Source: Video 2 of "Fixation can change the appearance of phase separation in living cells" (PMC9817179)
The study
The authors image fluorescently tagged proteins with intrinsically disordered regions (IDRs) in cultured human cells before and after paraformaldehyde fixation. They combine this with a kinetic model and live-cell single-molecule tracking to ask how fixation relates to protein interaction dynamics.

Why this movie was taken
It is an example of the single-molecule data. A live, unfixed U2OS cell overexpresses TAF15(IDR)-Halo-FTH1, an artificial protein joining the TAF15 IDR, a HaloTag and FTH1, a subunit that forms a 24-mer. Two Halo dyes label the same protein: 100 nM JFX549 shows its droplet-like puncta (apparently green here), and 20 nM photoactivatable PA-JF646, sparsely activated, shows individual molecules (apparently magenta). HILO illumination, 37 °C. The single-molecule channel used 500 ms exposures, which blur out fast-diffusing molecules; the puncta channel was taken once every 10 s. The view is a small crop; the printed clock runs from 0 to 499 s. Scale is not stated.

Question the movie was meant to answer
Where do individual molecules appear relative to the puncta, and how long does each one stay visible there?

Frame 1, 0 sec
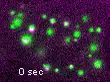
The cell has gathered an artificial protein into many separate condensates. FTH1 subunits normally assemble into 24-mers, so each particle should display up to 24 TAF15 IDRs. Known from other work, such IDRs attract one another through weak, short-lived contacts. Multiplied across a particle, these contacts can hold particles together in a protein-rich droplet that still exchanges with the dilute pool around it.

JFX549 marks the whole protein population, while sparsely activated PA-JF646 marks individual copies. With 500 ms exposures, only slow or bound copies form a spot; fast-diffusing ones blur into background. The experiment asks how long a copy stays in a condensate, although a spot can also vanish by bleaching, blinking or leaving the illuminated layer.

At the start, roughly twenty mostly rounded puncta of varied size are already present, so assembly preceded filming. At upper left, several touch or overlap, perhaps neighbours or an incomplete fusion. PA-JF646 signal coincides with several puncta: it lies off-centre in one large condensate and at the edge of a smaller one nearby, while other large puncta show little. Slowed copies thus appear mainly at condensates, but a single frame cannot give residence time, and a bright spot may contain more than one copy.

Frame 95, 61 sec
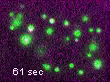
Individual copies leave the visible, slowed state on timescales of seconds to tens of seconds, while the condensates they sit in persist through the minute. PA-JF646 in the lower-left condensate stays bright at 9 s but is nearly gone by 20 s, though its JFX549 body remains. The large condensate's off-centre spot spreads toward the middle at 15–20 s and dims from about 25 s, but weaker signal stays inside and brightens again by 61 s; one copy moving and blinking, or several copies, could do this. A small lower condensate keeps full signal until about 35 s and then loses most of it within a few seconds, the abrupt drop expected when one or a few dyes go dark or depart. Other spots last longer: the condensate beside the large one carries signal throughout, although its position shifts, so one copy moving or several in succession could explain it.

This fits a stable assembly with turning-over members, but bleaching or blinking would look the same, so these durations are not yet residence times.

The touching upper-left condensates have not rounded into one, suggesting slow fusion or separation in depth. A small right-hand punctum brightens in JFX549, probably by moving into focus, though growth is possible.

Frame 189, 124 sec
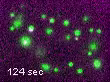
Some copies stay slowed for at least a minute while others disappear abruptly. The condensate beside the large one carries PA-JF646 at every sampled time, biased toward its lower side. A copy diffusing freely through a small liquid droplet should average over it, so the bias could mean restricted motion, perhaps in a 24-mer held by many IDR contacts; in reconstituted condensates of the related protein FUS, most molecules tracked moved in a confined way (PMC12047979). A small offset between the channels could add to it, and several labelled subunits or successive copies could prolong the signal.

In contrast, the upper-middle condensate loses about half its signal in one drop at about 64 s, and two small lower condensates dim within a few seconds of each other near 88 s, while their JFX549 bodies remain. The large condensate stays labelled throughout, with a spot that flickers and shifts inside it.

A compact PA-JF646 spot just below the right-centre condensate also persists. It coincides with a small JFX549 punctum of its own, clearly above the surroundings, so it is probably a small cluster or condensate rather than a lone copy bound elsewhere. Long visibility is therefore not limited to large bodies.

The condensates persist, and the upper-left group still has not rounded up.

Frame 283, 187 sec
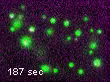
The condensates hold their arrangement while labelled copies within them behave differently. The small condensate at the far upper left gains a clear PA-JF646 signal by about 145 s and keeps it, with some flicker, to 187 s. Its JFX549 body sharpens and brightens over the same period, having faded by about half near 80 s, so a return into focus probably contributes; capture of a copy or photoactivation of one already inside could add the rest. The large lower-right condensate gains signal more gradually, roughly doubling from about 130 s to 155–180 s with little change in its body, which fits several copies accumulating or being activated there.

In the large condensate, the brightest signal shifts to the right side around 156–167 s, then weakens. This could be one copy moving through the interior or several in turn. The smaller neighbour dims sharply at 156 s but brightens again by 176 s, so a brief dip need not mean departure.

The compact spot below the right-centre condensate stays beside it through 176 s and is faint at 187 s, while its small JFX549 punctum remains. The dimming is therefore not loss of the whole particle; blinking, bleaching or departure of the labelled copy fits better.

The upper-left group remains unmerged. Its faint upper member becomes more distinct as an upper-middle punctum dims, probably reflecting changes in depth.

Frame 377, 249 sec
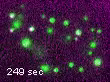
Several condensates gain slowed copies late in this interval while their JFX549 bodies stay put. PA-JF646 appears at the outer edge of the lowest member of the upper-left group by about 228–239 s, and in the right-centre condensate by 239 s; both keep it at 249 s. Recruitment from the dilute pool could explain this, but so could photoactivation of copies already inside. Near-simultaneous gains at separate sites perhaps favour activation.

The large condensate loses its distinct signal by 207–217 s, then regains it from 228 s, consistent with replacement or blinking. The far upper-left condensate has now carried signal for about 100 s, and the large condensate's small neighbour remains labelled too, so retention may be long at some sites, unless copies succeed one another.

The compact spot below the right-centre condensate returns by 207 s and persists, so its fading at 187 s was not a lasting loss; blinking or movement in depth fits better, unless another copy took the same site.

The upper-left group still has not merged.

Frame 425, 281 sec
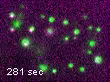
Slowed copies keep coming and going in place while the condensates endure. The middle condensate, nearly unlabelled at 249 s, gains PA-JF646 from about 255 s. By 271–281 s that signal spreads into a halo as its JFX549 dims. Both changes fit the condensate moving out of focus, although a copy wandering near its surface could also broaden the spot.

In the large condensate, a strong spot appears in the lower part at 255 s and stays there to 281 s, sliding only sideways. This off-centre hold suggests slow or restricted motion inside, unless successive copies appear at the same place. Its small neighbour nearly loses signal at 268–271 s but regains it by 276 s, so its long labelled period is interrupted, by blinking or by replacement.

The right-centre condensate's recent gain drops by more than half within a few seconds near 254 s, and weaker, variable signal follows, later at its left side. An abrupt partial loss with a constant JFX549 body suggests that one of several dyes went dark or left. By contrast, the far upper-left condensate and the lowest member of the upper-left group stay labelled throughout, the latter now for at least 40 s. The compact spot remains, but fainter.

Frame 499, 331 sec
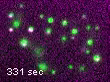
Retention now looks long at several sites. The lowest member of the upper-left group has shown PA-JF646 at every sampled time for about 100 s, and the far upper-left condensate for about 185 s. The former more than doubles in brightness at about 313–320 s while its JFX549 body brightens by only about a third, so a small depth change alone is unlikely and an extra labelled copy is plausible. The large condensate's neighbour brightens steadily from about 276 s, also consistent with more than one copy. The large condensate keeps its spot on the lower side throughout, so that off-centre hold has lasted about 75 s.

The right-centre condensate goes dark in PA-JF646 from about 313 to 321 s and lights up again by 325 s with no change in JFX549, which resembles blinking, or loss followed by replacement.

The middle condensate regains a compact JFX549 body by 331 s, supporting a previous move out of focus. Its PA-JF646 dims by roughly a third at 317–327 s and is compact again at 331 s, so blinking, depth or replacement could each explain the dip. In the lower-right condensate, broad signal peaks at the upper left at 297 s and lower right at 331 s, suggesting internal movement or different copies.

The compact spot flickers but persists. Below the large condensate, a diffuse JFX549 body strengthens, while a bottom-right punctum fades and blurs, probably through opposite changes in depth.

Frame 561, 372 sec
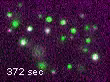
Labelled copies keep accumulating or turning over within condensates that stay separate, and the clearest gain is in the lower-right one. Already well labelled at 345 s, it rises by about half again between about 358 and 372 s, until signal nearly fills the body. A quick rise with little change in JFX549 brightness suggests copies captured or photoactivated inside, probably several given the broad signal. The large condensate loses its long-held lower spot by about 350 s, then abruptly gains a strong, more central one at about 362–365 s; replacement by another copy fits this move best, with internal movement and blinking possible.

The middle condensate carries clear PA-JF646 from 334 s onward, with modest fluctuations.

The lowest upper-left member has now stayed labelled for roughly 140 s, though it is weaker after about 355 s. Its JFX549 body dims over the same period, so part of that weakening is probably depth rather than loss of a copy. The far upper-left condensate also weakens gradually, perhaps as copies bleach or leave. The body below the large condensate brightens in both labels by 365 s and spreads into a faint ring by 372 s, more consistent with defocus than dissolution.

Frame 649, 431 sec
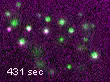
Copies stay slowed for minutes at several sites, while one small long-lived particle disappears. The lowest upper-left member has kept PA-JF646 for about 200 s, and its signal strengthens by 431 s although its JFX549 body is now dimmer, roughly two thirds of its level before the label appeared. The large condensate's neighbour and the middle condensate also stay labelled. The compact spot beside the right-centre condensate fades after 391 s and is lost by 420 s, and its small JFX549 punctum vanishes with it. Losing both labels together points to the particle leaving focus or coming apart, rather than one PA-JF646 dye bleaching or unbinding. The far upper-left condensate loses about a third of its signal around 390–406 s with only a small change in its body, so bleaching or departure fits there.

At 431 s, PA-JF646 sits toward the lower side in the large condensate, its neighbour, the middle and the lower-right condensates. A small offset between the channels may contribute, but the condensate up and left of the right-centre one does not share the bias, so an offset does not explain every off-centre spot.

The bodies below the large condensate and several on the right dim and blur while upper-middle ones keep their JFX549. Uniform bleaching alone does not fit; movement in depth is more likely, with some dissolution possible. No condensates visibly merge.

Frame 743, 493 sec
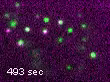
Near the end of filming, the condensates still exchange or reveal labelled copies without visibly merging. The clearest gain is in the condensate just up and left of the right-centre one: PA-JF646 nearly doubles within a few seconds at about 440 s and stays high to 493 s, while its JFX549 body becomes somewhat smaller and dimmer. So fast a rise fits one or a few copies being captured or photoactivated; a depth shift, bleaching or some protein loss could reduce the body. The lowest upper-left member stays labelled at every sampled time, now for about 265 s, with dips and recoveries. That suggests long retention in a multivalent assembly, if successive copies are not replacing one another.

At 473 s, signal lies on the right of the large condensate's neighbour but toward the lower left of the large condensate itself. A fixed channel offset cannot explain both, so internal position or movement probably contributes. The large condensate's signal peaks near 470–480 s and then drops by about a third by 493 s. Bodies below the large condensate fade to haze while upper-middle ones stay bright, so defocus is more likely than bleaching alone, with dissolution not excluded.

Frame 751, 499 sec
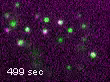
Over these last six seconds the system is largely unchanged: the condensates hold their places, and the slowed copies remain in the same ones. The lowest upper-left member weakens a little around 496 s but stays clearly labelled, extending its labelled run to about 270 s; its slight shift by 499 s could be small motion or localisation noise. The middle, lower-right and large condensates, and the one just up and left of the right-centre condensate, also keep PA-JF646, although the large one continues to dim. Upper-middle and right-centre condensates show strong JFX549 but little PA-JF646, as expected when few copies are activated.

Across the movie, slowed copies appear mainly at condensates, with visible stays ranging from seconds to apparently minutes. Long stays probably reflect many IDR contacts per FTH1 particle, but FTH1 itself may help: ferritin condensates in HeLa cells, formed with the partner NCOA4, recovered only about 20% of bleached FTH1 within 10 min (PMC9452830). Bleaching, blinking, focus changes and successive copies prevent reading the stays directly as residence times. The touching upper-left bodies never visibly fused in 499 s, consistent with slow fusion or separation in depth.

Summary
TAF15 IDRs on FTH1 particles, each potentially a 24-mer, probably bind one another through many weak contacts. Together these keep condensates stable while members can exchange. FTH1 itself may add to this: ferritin condensates formed with NCOA4 in HeLa cells exchange slowly, with about 20% FRAP recovery within 10 min (PMC9452830). Roughly two dozen bodies were present at 0 s. Many persisted to 499 s, and none visibly merged.

Slowed PA-JF646 copies appeared mainly at condensates. Some signals vanished within 20 s or in one abrupt drop. Others were long-lived: the far upper-left condensate was clearly labelled from about 145 s, when its body also returned to focus, and weakened after 390 s; the lowest upper-left member was labelled from about 229 s to 499 s. Total PA-JF646 signal at puncta fell until about 125 s and exceeded its starting level in most samples from 275 s, with abrupt gains in several condensates. Activation or capture therefore outpaced loss, and bright late spots probably hold several copies.

Late in the movie, many JFX549 bodies shrank, and the lower ones blurred or disappeared. Upper-middle bodies kept most of their JFX549, so uniform bleaching alone does not fit; defocus is likely, with protein loss possible. The layout stayed recognisable, but after about 190 s most of the field drifted and the right-hand condensates moved relative to the rest.

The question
The movie answers this partly. It clearly shows that most visible slowed molecules coincide with JFX549 puncta, as at 0, 281 and 499 s. Even the compact spot below the right-centre condensate sat on a small JFX549 punctum; both labels faded there and were gone by about 420 s.

Visible stays range from seconds to apparently minutes. The lowest upper-left signal lasted about 270 s. These are not true residence times: bleaching or defocus can shorten them, while successive or multiple labelled copies can lengthen them. The right-centre condensate, dark for only about 10 s near 313–321 s with its body unchanged, shows how blinking or replacement can interrupt a stay. The long exposures also hide fast molecules, so the spatial preference applies only to slowed ones.

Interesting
1. In the large condensate a spot stayed on the lower side from 255 to about 340 s. It lay farther off-centre than the small offset seen between the channels elsewhere, which suggests restricted motion inside, as reported for reconstituted FUS condensates (PMC12047979). Successive copies at one place remain possible. Confidence is moderate. Faster tracking of sparser labels, with beads to register the channels, would test this.

2. The large condensate's bright JFX549 area shrank about fourfold by 450–499 s, while upper-middle ones changed much less. Selective protein loss or a changing focal plane fits better than uniform bleaching. The apparent change is clear; its cause is uncertain. Z-stacks with infrequent illumination, calibrated for total fluorescence, would separate these.

3. The lower-right condensate and those just above it moved about one condensate diameter upward, while the middle condensate and its left-hand neighbour kept a nearly constant spacing and small lower-middle bodies did not rise. This suggests regional flow or deformation of their surroundings in addition to whole-field drift. I am moderately sure of the relative motion, less of its cause. Tracking condensates alongside inert particles and a cell-structure marker, with and without cytoskeletal inhibitors, would test it.

